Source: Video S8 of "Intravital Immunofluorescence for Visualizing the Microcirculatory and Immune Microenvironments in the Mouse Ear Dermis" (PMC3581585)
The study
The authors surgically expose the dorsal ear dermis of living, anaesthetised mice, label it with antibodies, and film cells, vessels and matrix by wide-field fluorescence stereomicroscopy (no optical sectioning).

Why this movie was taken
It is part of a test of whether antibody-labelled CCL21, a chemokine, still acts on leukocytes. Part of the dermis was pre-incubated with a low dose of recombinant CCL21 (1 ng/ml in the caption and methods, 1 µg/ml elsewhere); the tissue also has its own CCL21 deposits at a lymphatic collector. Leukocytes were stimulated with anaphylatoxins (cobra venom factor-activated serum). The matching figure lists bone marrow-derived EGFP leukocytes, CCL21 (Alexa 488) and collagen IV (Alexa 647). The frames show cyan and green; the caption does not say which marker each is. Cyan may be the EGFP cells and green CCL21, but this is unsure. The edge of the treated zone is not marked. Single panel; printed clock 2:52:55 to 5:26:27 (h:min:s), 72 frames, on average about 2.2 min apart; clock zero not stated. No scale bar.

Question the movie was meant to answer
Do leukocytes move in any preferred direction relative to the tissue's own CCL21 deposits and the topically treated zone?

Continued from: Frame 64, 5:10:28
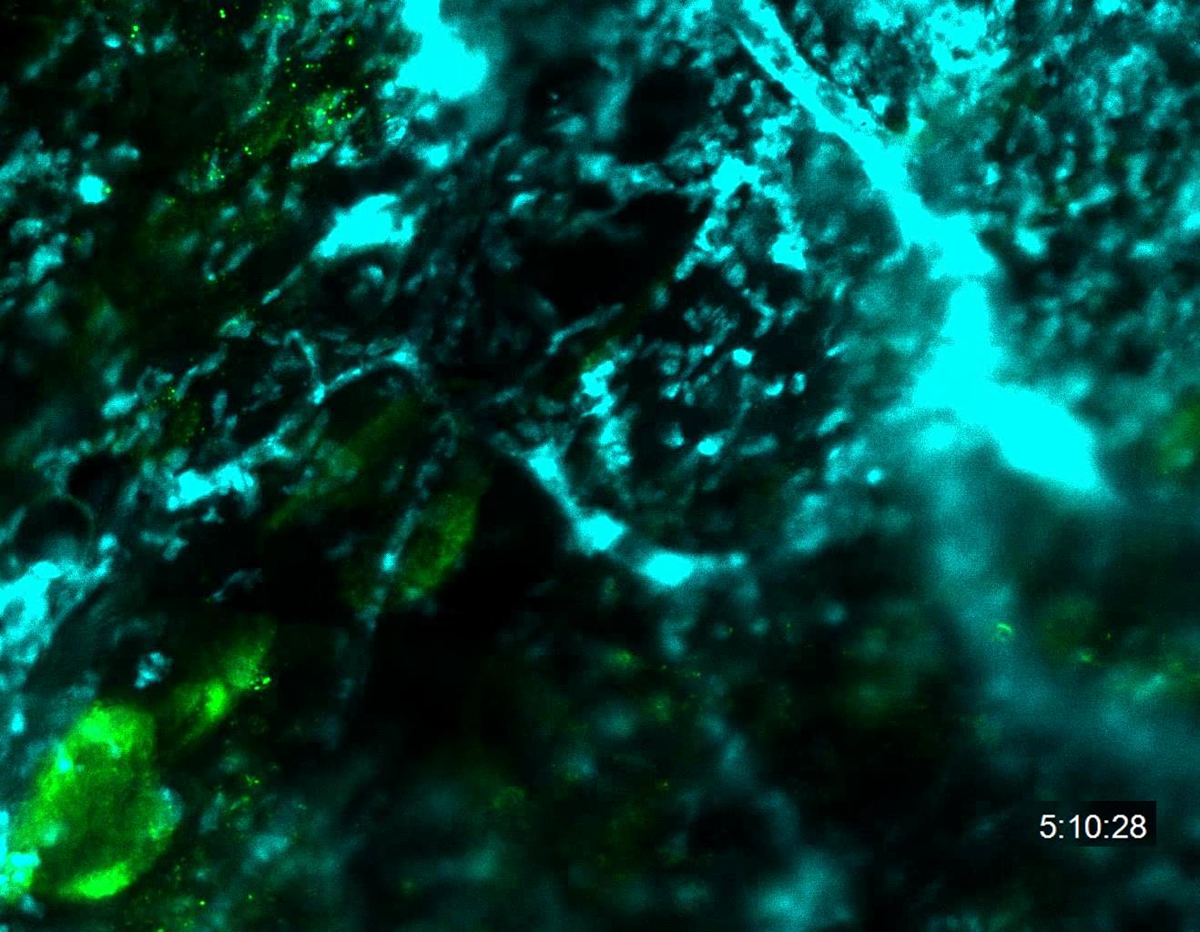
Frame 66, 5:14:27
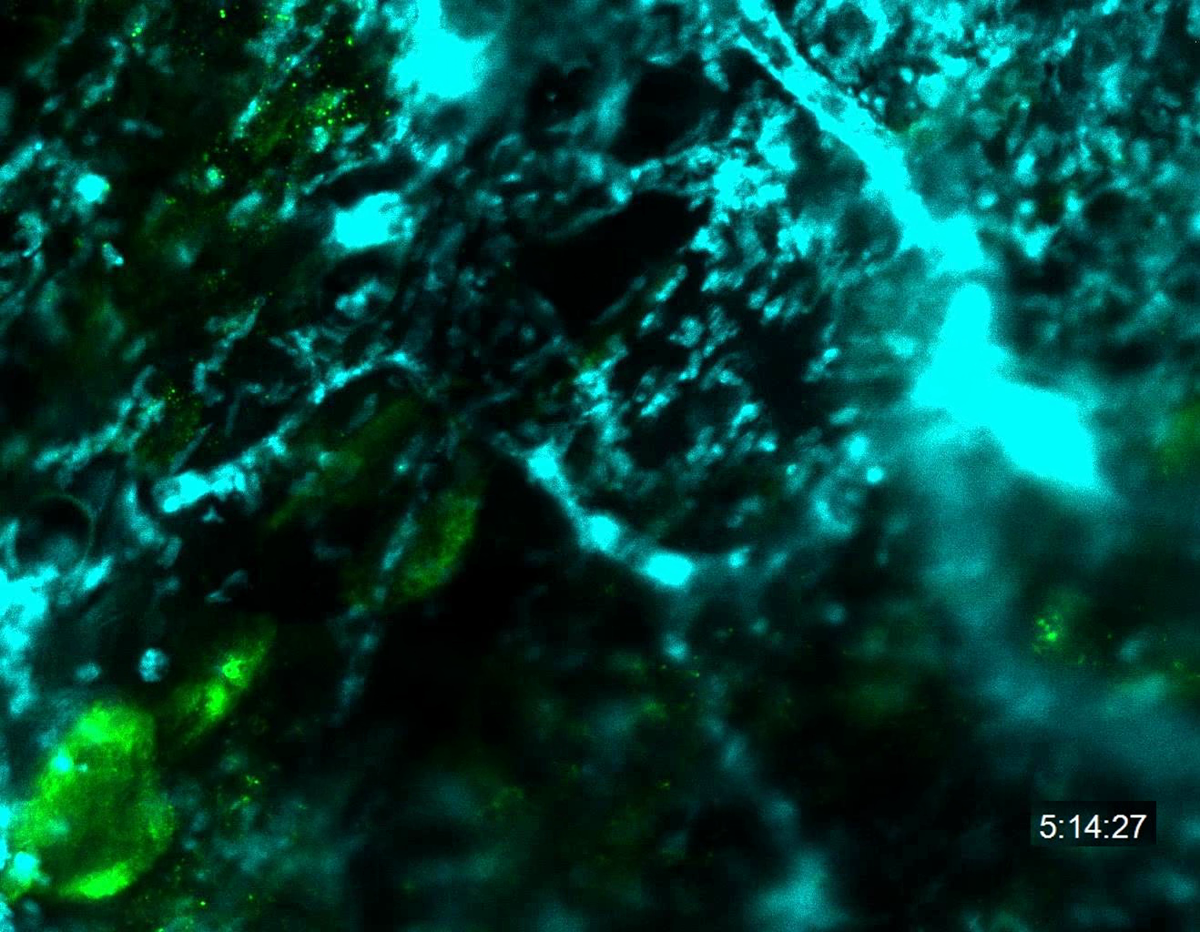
Leukocytes in the gap keep changing shape individually. Slim cells are commoner at 5:12:27 than at 5:10:28, but by 5:14:27 slim and compact cells are mixed again, the slim ones mostly on the slanting axis, while a pocket on the trunk-facing side looks emptier. Brief actin protrusions along matrix fibres would explain this, again without a net heading. The bright clump nearer the trunk also loosens, probably as cells spread from it.

In the link, the compact spot has held its place for about 56 minutes, now with brighter neighbours. No clear new bout begins at the branch point.

The solitary cell near the sac rounds up in place. A spot brightens over the sac's upper part as signal at its outer edge fades, so no cuff builds.

Two groups of presumed CCL21 granules are mobile while the large deposits stay fixed. One remains over the tapered segment, probably inside a cell lingering there. The other leaves the deeper branch and becomes a brighter cluster beyond it, consistent with label carried by a phagocyte.

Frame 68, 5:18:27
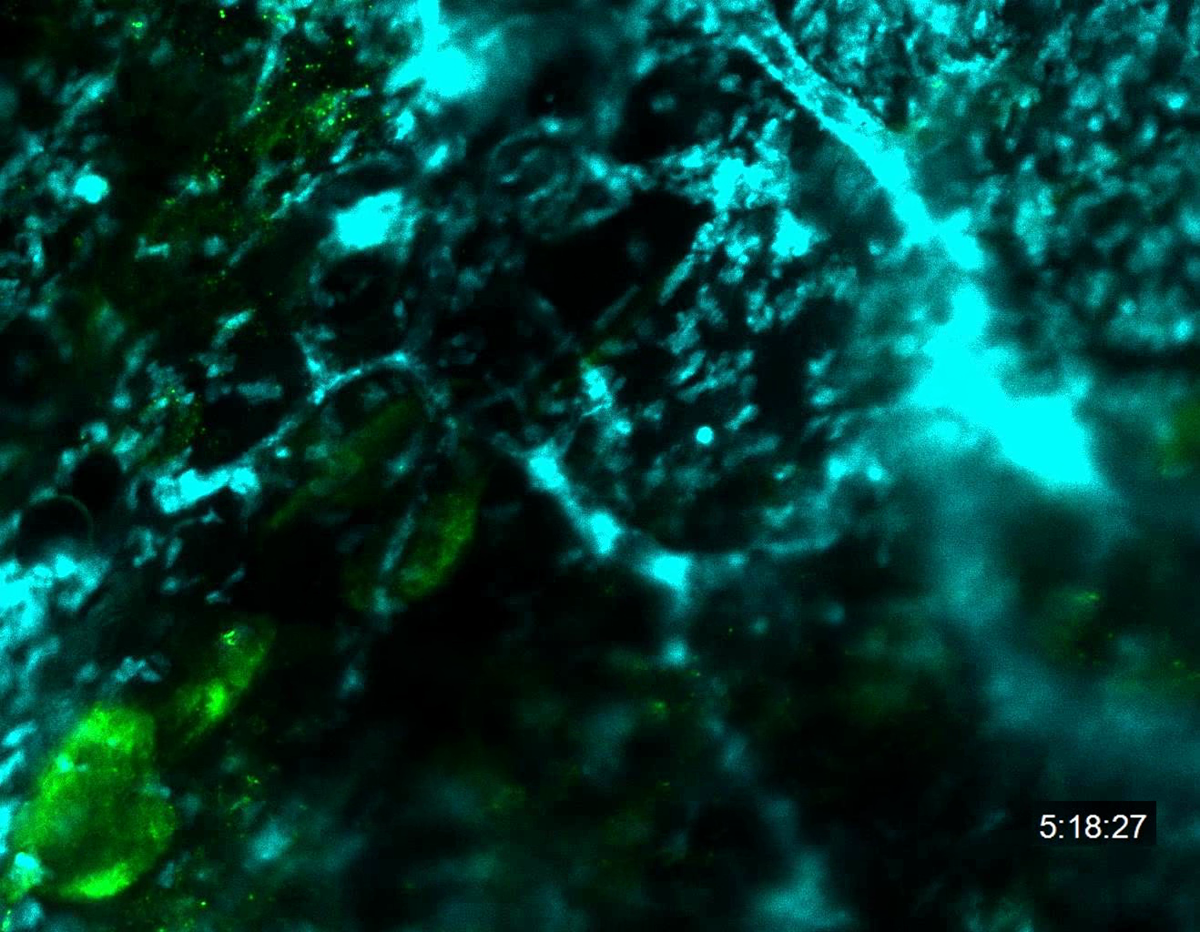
Leukocytes are probably gathering once more on the outer side of the branch point. A projection appears there by 5:16:27 and persists as a smaller shoulder at 5:18:27, a fifth bout at this site, although saturation still hides any crossing. In the link, the compact spot holds its place (about 60 minutes in all) as neighbours regroup around it. The finer branch's clumps merge and then separate, consistent with packed cells shifting inside.

In the gap, many cells keep the slanting axis. One very bright, round body stands out there at 5:18:27, perhaps a cell that has rounded up or is dying, or one that has come into focus.

The granular presumed CCL21 cluster beyond the branch point shifts stepwise in one direction while the large deposits stay fixed, strengthening the idea of label carried inside a mobile phagocyte. The other carried cluster crosses the tapered segment from its middle to the opposite margin by 5:18:27. Near the sac, the solitary cell spreads irregularly and dims with little displacement, and no cuff forms.

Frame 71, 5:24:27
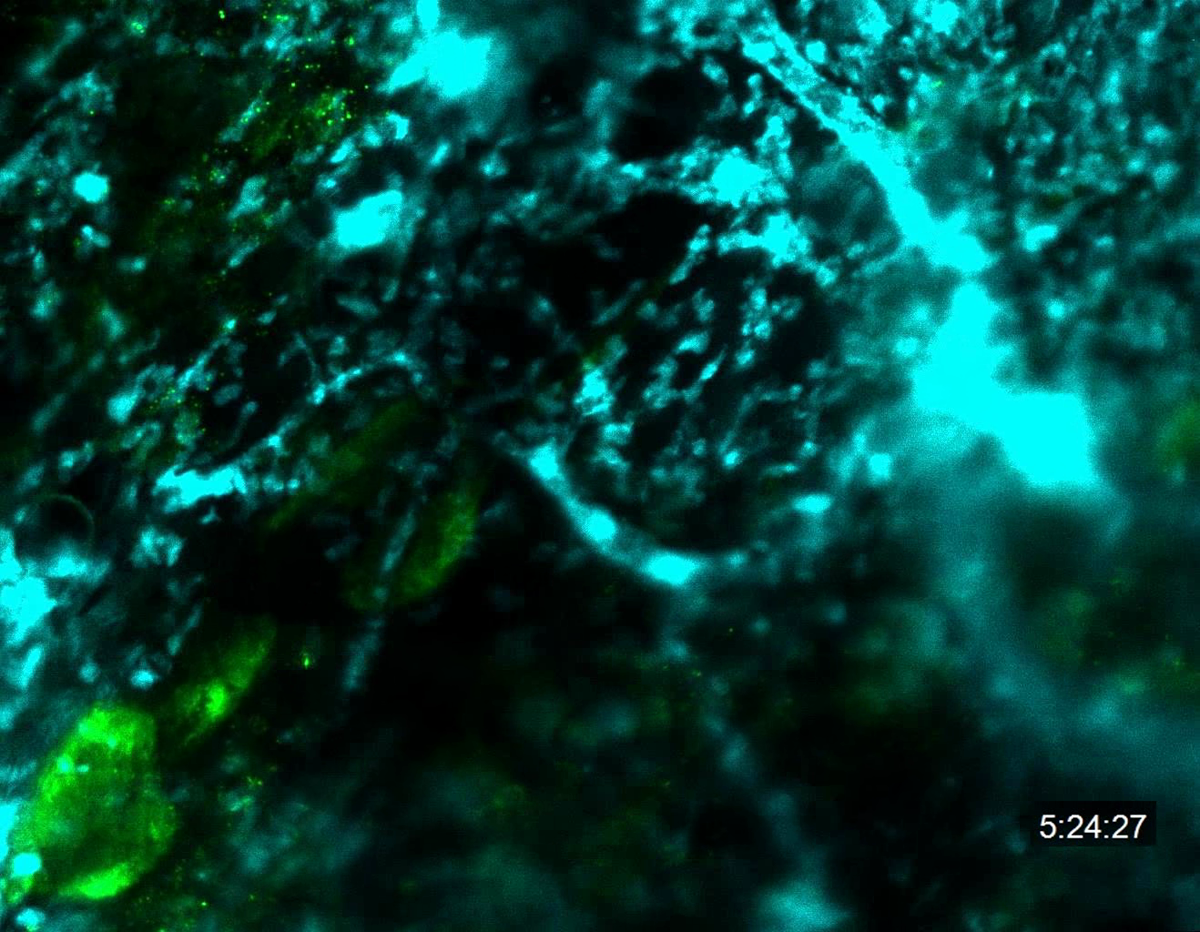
The cell-like carrier of presumed CCL21 granules leaves the tapered segment beside the sac. Its granular cluster, which reached this segment with label already aboard by 5:00:28, crosses the far end at 5:20:28, lies at the outer edge by 5:22:27 and is clearly separate by 5:24:27, while the segment stays fixed. Having spent some 20 minutes over the deposit, it may have probed the surface or taken up more label, but the visible granules did not originate there. A phagocyte that ingested antibody-bound label elsewhere is the simplest explanation, though its body is not identifiable. The granules beyond the branch point have largely faded.

In the gap, slim cells form a slanting chain at 5:20:28, become clumped at 5:22:27, then partly re-elongate. The very bright round cell loses its prominence after 5:20:28, favouring transient rounding or a depth change over lasting death.

The fifth branch-point projection enlarges through 5:22:27 before broadening into a shoulder. The link's stationary spot is distinct at 5:20:28, about 62 minutes after it was first clear, then merges with a larger, brighter body. The solitary cell near the sac compacts almost in place, and still no cuff forms.

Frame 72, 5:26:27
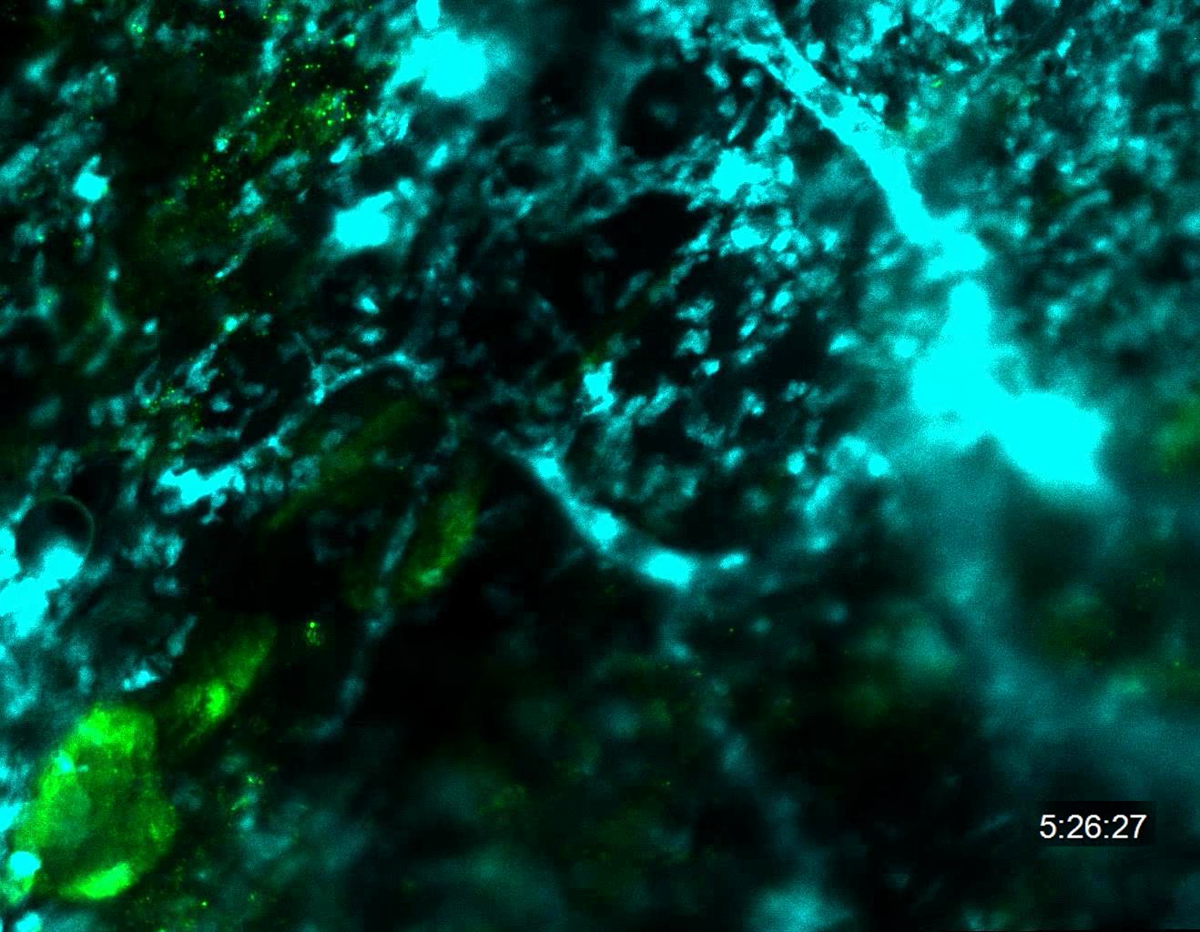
Leukocytes in the gap become somewhat more compact. The chain and clumps of 5:24:27 break into separate, mostly short or rounded cells, and a bright clump nearer the trunk loosens into individuals, probably as protrusions retract and contacts break, though some exchange of cells is possible. In the link, a bright body still occupies the adherent spot's site, but it is larger than before, so this may be a neighbour on top of it. The branch-point shoulder persists with no resolved crossing.

The granular presumed CCL21 label moves a further step from the tapered segment, as a crawling carrier would. The solitary cell near the sac re-spreads almost in place, and no cuff forms.

The movie therefore ends with motile leukocytes, no common heading and no cuff, but with more cells near the tissue's own presumed CCL21: leukocyte signal in a band around the sac has about doubled since 4:18:27, far more than in the gap. Similar gains along the same side of the field, away from the sac, and a packed vessel beside it mean that local supply or spreading could explain this as well as attraction. The treated zone remains untestable by eye because its edge is unmarked.

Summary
In inflamed dermis, leukocytes leave the blood, crawl through the matrix and may follow bound chemokines such as lymphatic CCL21. Here the presumed EGFP leukocytes fill a branching microvessel at 2:52:55, with few resolved cells in the gap between the trunk and the finer branch. The gap fills steadily to 3:30. Blur from 3:35 to 4:06 and sharper focus from 4:18:27 prevent comparing cell numbers across those steps.

From 4:18:27, with steady focus, cells in the gap mix slim and compact shapes, and the slim ones mostly share one slanting axis, as expected of crawling along matrix fibres. Cells appear to gather in bouts on the outer side of the branch point from about 4:24; saturation and depth hide any wall crossing. One spot in the link to the finer branch stays put from 4:18:27 to about 5:20, consistent with firm adhesion. The large presumed CCL21 deposits stay fixed, while small groups of granular label travel, the first from about 3:45.

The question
The movie answers partly. No common heading is visible: neighbouring frames show no net drift of the cells in the gap, and their slanting axis does not reveal direction of travel.

The distribution does shift. Between 4:18–4:26 and 5:18–5:26, leukocyte signal close around the sac rises about 2.3-fold and resolved spots there from about 15 to 24. The gap gains only about 20%, tissue beyond the trunk barely changes, and the crowd beside the upper trunk dims by about 12%. This could be weak attraction to CCL21. However, the same side of the field away from the sac also gains 1.8-fold, a packed vessel borders the sac, and haze contributes, so outward spreading or local emigration fits equally well. No cuff forms. In the companion movie with the higher CCL21 dose, by contrast, a dense leukocyte mass builds up beside labelled deposits.

The movie cannot test preference for the treated zone, because its edge is unmarked. Uncertain marker identity and untracked cells also limit the answer.

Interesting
1. Granular presumed CCL21 label appears below the sac at 4:40:28, moves up its flank, overlaps the tapered deposit by 5:00:28, steps off and back on, and leaves after 5:20. A phagocyte carrying antibody-chemokine complexes would explain this, so labelling could itself redistribute chemokine. The movement is fairly certain; that one carrier made the whole journey is probable, and its identity is unknown. Macrophage and lysosome labels, with Fc-receptor blockade or Fab fragments, would test this.

2. Leukocytes in the gap seem to round up and stretch together, for example at 4:34–4:42. Across 4:18–5:26, however, the share of elongated cells varies no more than expected from about 20 independently changing cells per frame, so a shared signal need not be invoked. Confidence is moderate, because cells overlap and few are resolved. Fast confocal tracking of sparse cells would settle it.

3. Projections recur on the branch point's outer side around 4:24, 4:34–4:48, 5:04 and 5:16–5:24. They do not follow the opposite edge and only weakly follow overall brightness, so local gathering is more likely than flicker. In cremaster venules, neutrophils use preferred exit sites early in inflammation and can pause under the endothelium for over 20 minutes (PMC6456621). Whether this is such a site is unknown; optical sectioning with vessel-wall and ICAM-1 labels, and integrin blockade, would test it.

